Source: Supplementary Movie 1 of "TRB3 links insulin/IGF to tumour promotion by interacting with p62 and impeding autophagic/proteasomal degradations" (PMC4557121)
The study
The authors ask what the stress protein TRB3 does in cancer cells exposed to insulin or IGF-1, including whether it affects autophagy. They compare human liver cancer HepG2 cells carrying a control shRNA with cells carrying shRNAs against TRB3, with or without IGF-1.

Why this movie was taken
It is the untreated control of a set of six movies: control-shRNA cells, no IGF-1 mentioned in the caption. Cells were infected with an adenovirus carrying mRFP-GFP-LC3, a tandem reporter of autophagy, and filmed live on a spinning-disc type 3D live cell imaging system (UltraVIEW VoX). Structures with both red and green signal (yellow in the overlay) are read as autophagosomes; red-only structures are read as autophagolysosomes, where the GFP signal is lost. Single merged panel, 24 frames. The methods give one image every 5 s, played at 4 frames per second; no clock or scale bar is printed in the frames shown.

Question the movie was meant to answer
In control cells, what mix of red-only and red-plus-green LC3 structures is present, and how do they behave over time?

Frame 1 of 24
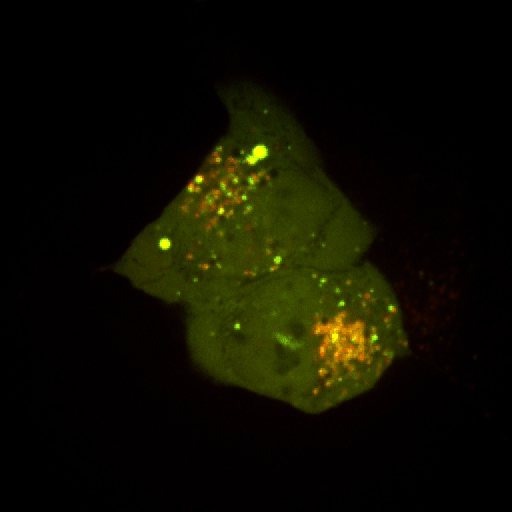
These HepG2 liver cancer cells are running autophagy with TRB3 intact, and the tandem LC3 reporter shows which stage each vesicle has reached. Free LC3 is soluble; once lipidated, it attaches to the forming autophagosome membrane. The new autophagosome is near neutral, so mRFP and GFP both shine. After fusion with lysosomes, acid quenches GFP while the hardier mRFP persists until it is degraded. The mix of the two therefore reports how far cargo has moved toward degradation, and this control sets the baseline for TRB3 knockdown and IGF-1.

Flux appears to reach the acidic stage here: the touching cells hold mRFP-dominant vesicles among many that keep GFP. Intermediate ratios probably mark partial acidification or unresolved neighbours. Much of the reporter is still soluble, filling the cells diffusely. In the lower cell, vesicles pack into one dense, mRFP-rich cluster, probably where microtubule transport gathers lysosomes near the nucleus; the upper group is looser and more mixed. A few large, intense bodies carry both signals and could be big autophagosomes or aggregates of overexpressed LC3. A faint neighbour shows mostly mRFP puncta with little soluble reporter, suggesting low expression. One frame cannot distinguish steady turnover from stalled vesicles.

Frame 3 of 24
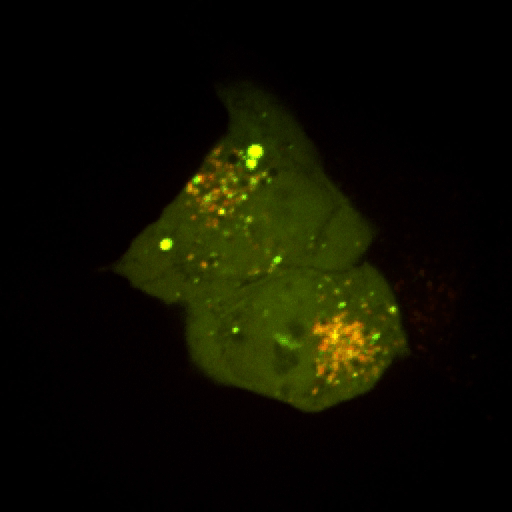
The vesicles are being jostled and carried short distances while their acidification stage stays much the same. Over about 10 s, by the stated 5 s interval, puncta in the upper group swap neighbours, whereas the lower cell's mRFP-rich cluster holds its place and mainly rearranges inside. That fits short motor-driven runs and tethering in a crowded cytoplasm, though focus drift could add apparent movement.

The largest dual-signal body and its smaller partner shift around each other and now look like two round bodies in contact, with no merging seen. At the cell edge, a dual-signal punctum becomes a GFP-rich spot beside an mRFP-rich one. This is probably two neighbours separating, or one vesicle moving between colour exposures, rather than a change of stage.

No vesicle convincingly loses GFP. The soluble reporter shifts slightly toward GFP, because its GFP signal steps up by about 5% after the first frame while its mRFP barely changes. A step shared by both whole cells is probably an imaging change, so small ratio shifts toward GFP should not be read as loss of acidity.

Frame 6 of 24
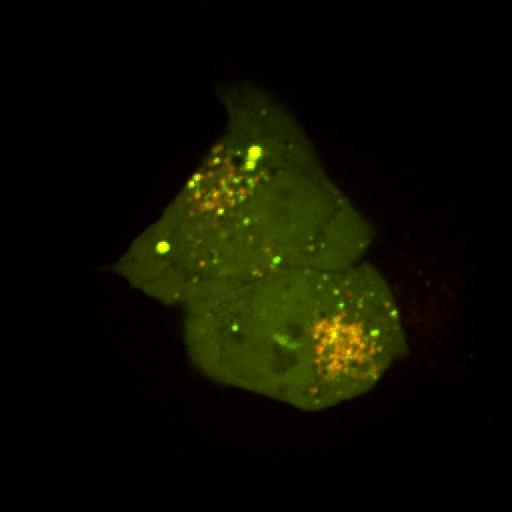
Vesicle traffic continues with no convincing handover from autophagosome to acidic autolysosome. Over about 15 s, the lower cell's mRFP-rich cluster keeps its position while its vesicles rearrange locally, consistent with tethering or crowding near the nucleus. The large solitary dual-signal body in the upper cell jitters back and forth and ends only about a quarter of its diameter nearer the cell's pointed end. That is too small and irregular for a sustained motor run; hindered, diffusion-like movement is more likely. The big paired bodies stay in contact without clearly fusing.

At the upper cell's edge, the separated GFP-rich and mRFP-rich signals soon give way to dual-signal puncta. That supports the earlier reading of movement or overlap rather than a stage change.

The clustered vesicles look less mRFP-dominant, but mRFP is also fading in the soluble pool and in the faint neighbouring cell. Bleaching therefore explains this better than lysosomes losing acidity, and it could make the GFP-retaining fraction look larger as the movie runs.

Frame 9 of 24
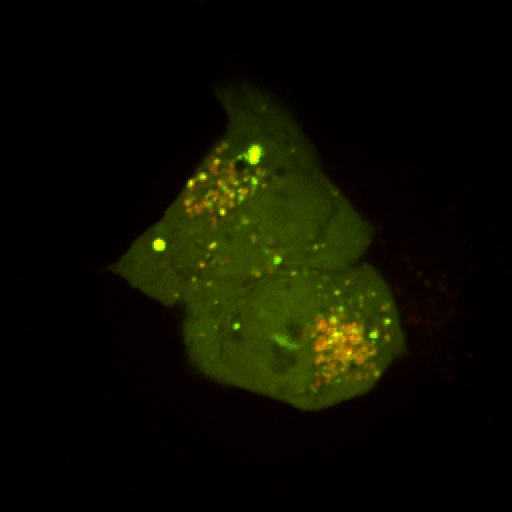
The two large dual-signal bodies in the upper cell now come together, collapsing over about 15 s from a large body with a smaller partner into one oval outline. They could be fusing, but one sliding over the other would look the same. Both keep strong GFP, so contact has brought no visible acid quenching. The solitary large body shifts by about a third of its diameter, mainly toward the nearby cell margin.

Smaller vesicles remain mobile: two dual-signal puncta at the upper cell's edge first touch and then part, showing that contact need not lead to fusion. Below that group, an mRFP-rich spot appears briefly and a dual-signal one follows nearby, which probably reflects passing vesicles rather than one changing stage.

The lower cluster stays in place and its vesicles look rounder and better separated. It remains the most mRFP-rich structure, but its mRFP:GFP ratio slips a few per cent further, in step with the soluble reporter. Vesicles and cytosol changing together again points to mRFP bleaching, with no sign that the clustered vesicles are gaining or losing acidity.

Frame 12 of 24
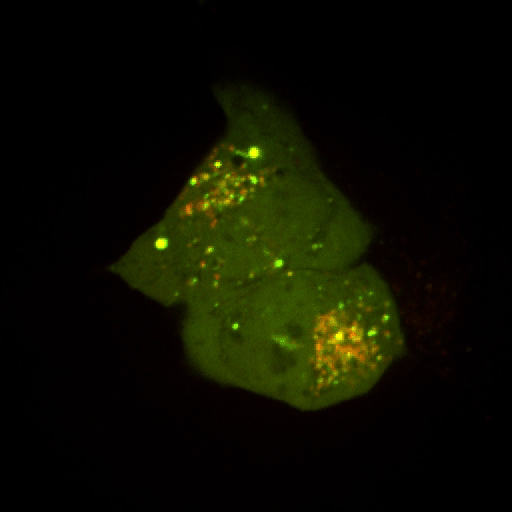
The big dual-signal bodies in the upper cell still show no sign of acidifying: over about 15 s the oval pair resolves into one smaller, round body with GFP still strong. Two fusing vesicles should leave a body at least as large, yet the bright core is now smaller than the larger body was alone. The partner probably slid behind or out of focus, with the remaining body partly out of focus too, although fusion with rounding is not excluded. A thin, GFP-rich strand lies beside this body along a dark, largely reporter-free space, perhaps a lipid droplet or vacuole; the strand could be an LC3-coated tubule or a row of unresolved vesicles.

The solitary large body edges slightly back from the pointed end and gets no nearer the cell margin, so its movement so far is not steadily directed.

The upper group keeps reshuffling, with mRFP-rich vesicles gathered at its lower margin and dual-signal ones among and above them. The lower cell's cluster stays anchored and mRFP-rich, so both stages persist side by side without a traceable conversion.

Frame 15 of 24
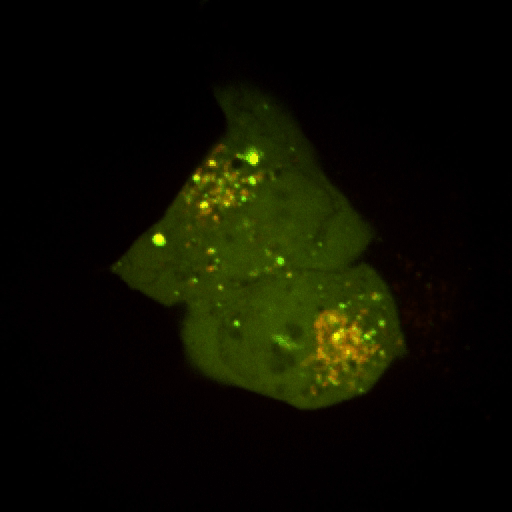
Autophagosomes and acidic autolysosomes now mingle closely in the upper cell, yet without a visible handover. At the lower margin of its vesicle group, the mRFP-rich vesicles line up in a short, pronged streak for about 5 s and then separate, more like passing vesicles than a lasting tubule. One bright dual-signal punctum stays beside or over them for about 10 s. It keeps its GFP, so this may be docking or simple overlap, with no sign of its contents acidifying.

The big dual-signal body by the dark space regains an irregular, lobed outline. This favours the partner having slipped out of focus over fusion with rounding. The GFP-rich strand breaks up into separate spots and then reappears, so it looks more like shifting vesicles than a stable tubule. The solitary large body moves by about a third of its diameter, again toward the cell margin.

In the lower cell, the mRFP-rich cluster stays anchored but puts out a short streak toward the cell's middle, probably a few vesicles lining up along a track or a lysosomal tubule. Dual-signal puncta lie mostly around its outer side, so the late-stage vesicles remain concentrated within.

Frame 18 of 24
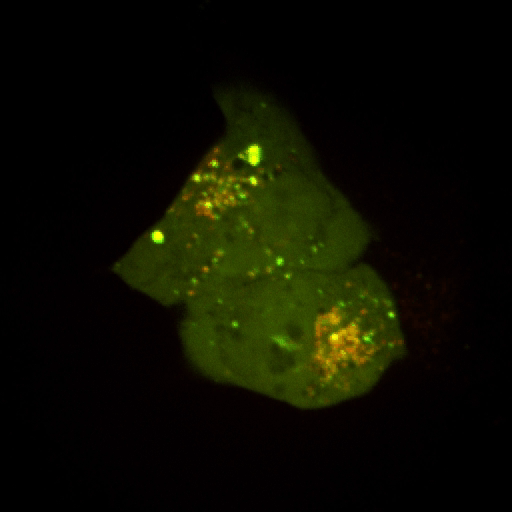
Acidic vesicles in the upper cell regroup without visibly converting their neighbours. Over about 15 s, the mRFP-rich vesicles at its group's lower margin draw back into a compact patch. The bright dual-signal punctum beside them becomes smaller and dimmer but keeps GFP, so it more likely shifted in depth or was overlapped than acidified, which should spare mRFP.

The big dual-signal body by the dark space lengthens again into two stacked lobes. This strengthens the case that its partner had moved out of focus and weakens the case for fusion. The solitary large body continues slowly toward the cell margin, by about a quarter of its diameter.

Nearer the border between the two cells, mRFP-rich and GFP-retaining vesicles now lie in a loose row, possibly along a shared microtubule, and keep distinct signals. In the lower cell, the cluster's inward streak disappears, which argues against a stable tubule. The cluster otherwise stays anchored, while a dual-signal punctum lies closer to the cell edge, so vesicles outside it probably move more freely.

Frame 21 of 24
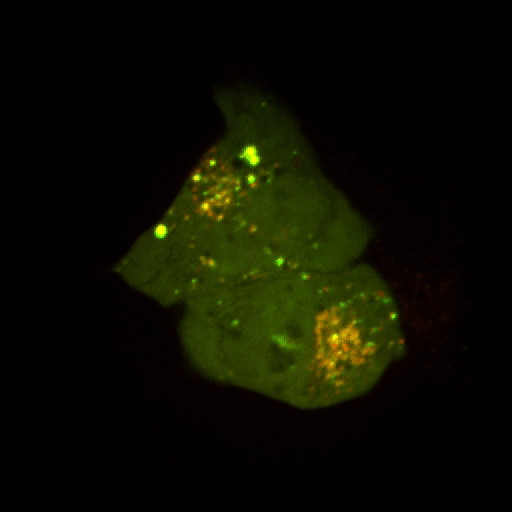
Autophagosomes and acidic vesicles keep meeting and separating in the upper cell, and no vesicle visibly passes into the acidic stage. In the loose row near the cell border, an mRFP-rich and a GFP-retaining vesicle draw together into one mixed body by about 10 s, then resolve into two adjoining spots that still hold GFP. Brief tethering or crossing paths explains this better than completed fusion. At the border, a dual-signal punctum that had held its place gains an mRFP-rich neighbour; by the next frame a similar pair lies farther along the border, a little more than one large-body diameter away. If it is the same pair, that 5 s step suits a motor run. A thin mixed streak along the border is probably vesicles on a shared track, though a tubule is possible.

The dual-signal punctum on the mRFP-rich patch brightens again, supporting the earlier reading of a shift in depth or overlap. The big body's two lobes tilt without merging, and the solitary body moves about half its diameter, along the margin and away from the pointed end.

The lower cell's mRFP-rich cluster stays anchored, with GFP-retaining puncta in an arc between it and the cell edge. A bright GFP-retaining punctum at its outer side dims in mRFP at least as much as in GFP before it is lost among its neighbours, so focus or depth explains this better than acid quenching.

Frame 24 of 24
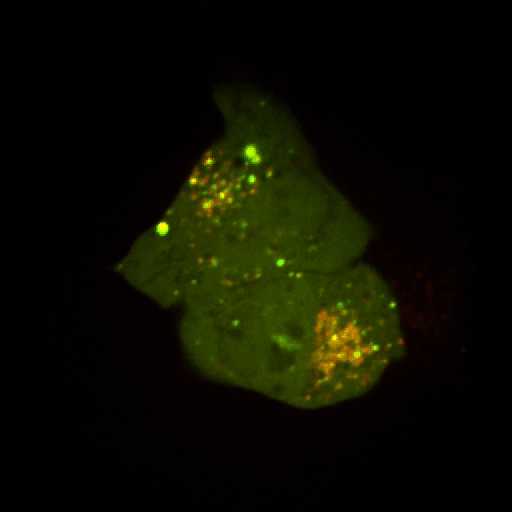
Acidic vesicles and GFP-retaining autophagosomes still coexist as the movie ends, about 115 s in by the stated interval, with no traceable conversion. In the upper cell, the adjoining vesicles in the loose row pull apart into an mRFP-rich spot and a mixed one, supporting contact without completed fusion. The thin streak along the cell border gives way to separate puncta, favouring passing vesicles over a tubule. The pair that had appeared farther along the border resolves into two dual-signal puncta, which slide part of the way back side by side, as back-and-forth transport on one track would produce.

The lower cell's mRFP-rich cluster stays anchored while the GFP-retaining arc outside it breaks up. Bright GFP-retaining puncta now lie at the cluster's outer side; they may have been delivered there or come into focus. A GFP-rich strand stays fixed between two dark bodies in a smooth, evenly labelled region that is probably the nucleus. The dark bodies would then be nucleoli, and the strand a nuclear LC3 assembly rather than an autophagosome.

The big bodies keep GFP, so they remain unacidified or are aggregates. A full maturation probably takes longer than this, so the short window shows a mixed population but cannot measure flux.

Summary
These HepG2 cells lipidate soluble LC3 onto autophagosome membranes. The tandem reporter marks near-neutral autophagosomes with both mRFP and GFP; after lysosomal fusion, acid quenches GFP and leaves mRFP. Over about 115 s by the stated interval, both stages persisted side by side and no vesicle could be followed through the conversion.

The lower cell held a dense, mRFP-rich cluster in place throughout, probably against its nucleus, with only internal rearrangement. Its mRFP:GFP ratio fell and partly recovered in step with the soluble reporter, so fading of the fluorophores explains the change without any change in acidity. GFP-retaining puncta outside it changed position. The upper cell's looser, mixed group reshuffled continually. At 70–85 s its mRFP-rich vesicles gathered into a patch, which loosened by 100 s. At 85–115 s, two vesicles near the cell border met and then separated without completed fusion, while a nearby pair appeared to run along the border and partly return.

The paired large dual-signal bodies appeared as one at 55 s but were two-lobed again by 85 s, so the partner probably moved out of focus. The solitary large body first jittered, then moved slowly to the cell margin, a little more than one body diameter in all. The large bodies kept their GFP.

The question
The movie answers this partly. Control cells contain both classes in all frames, but strongly mRFP-dominant vesicles are the minority among the spots that can be resolved. In frames 1, 9, 17 and 24, about 110–125 such spots were counted. Roughly 45–50% had an mRFP:GFP ratio no more than 1.5 times that of the soluble reporter, 42–47% were intermediate, and only 7–9% exceeded four times. The mix hardly changed. The lower cell's cluster is mRFP-dominant yet keeps GFP above the soluble level, so it is not a set of purely red-only vesicles. Behaviour is local jostling, brief contacts and short displacements around an anchored cluster, with no traceable GFP loss.

The proportions are approximate: crowding blends neighbours, soluble reporter overlies the vesicles and mRFP fades. GFP retention also does not prove that a vesicle is unfused, since in HEK293T cells most LC3 vesicles positive for the lysosomal protein LAMP1 were still neutral (PMC8732932). The window is too short to measure flux. In the companion movie of one TRB3 shRNA, 47–62% of spots exceeded four times by the same count. This agrees with more acidic vesicles there, but one field per condition and possibly different settings cannot establish an effect of TRB3.

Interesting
The touching cells organise late vesicles differently: one compact cluster against a loose, mixed group. This could reflect lysosome positioning, nutrient state or cell shape. The difference is clear, but two cells prove little. Co-label lysosomes, centrosome and nucleus across many cells, then depolymerise microtubules.

The large bodies keep GFP throughout, and the solitary one moves slowly toward the cell margin. They may be stalled autophagosomes or aggregates of overexpressed LC3; I lean modestly toward aggregates. Lipidation-defective LC3 (G120A), endogenous LC3 staining, p62 co-labelling and correlative electron microscopy would separate these.

A GFP-rich strand in the lower cell stays fixed between two dark bodies in all frames. It is probably inside the nucleus: the dark bodies look like nucleoli, which hold less reporter but do not exclude it, and a companion shRNA movie shows a similar GFP-rich patch beside a nucleolus. Soluble tagged LC3 is enriched in nuclei and appears to join large complexes there (PMC2843706), so this may be a nuclear LC3 assembly. Why it is richer in GFP than the soluble pool is unclear; incompletely matured mRFP or autofluorescence are possible. Image uninfected cells and single-colour LC3, with DNA and nucleolar stains.

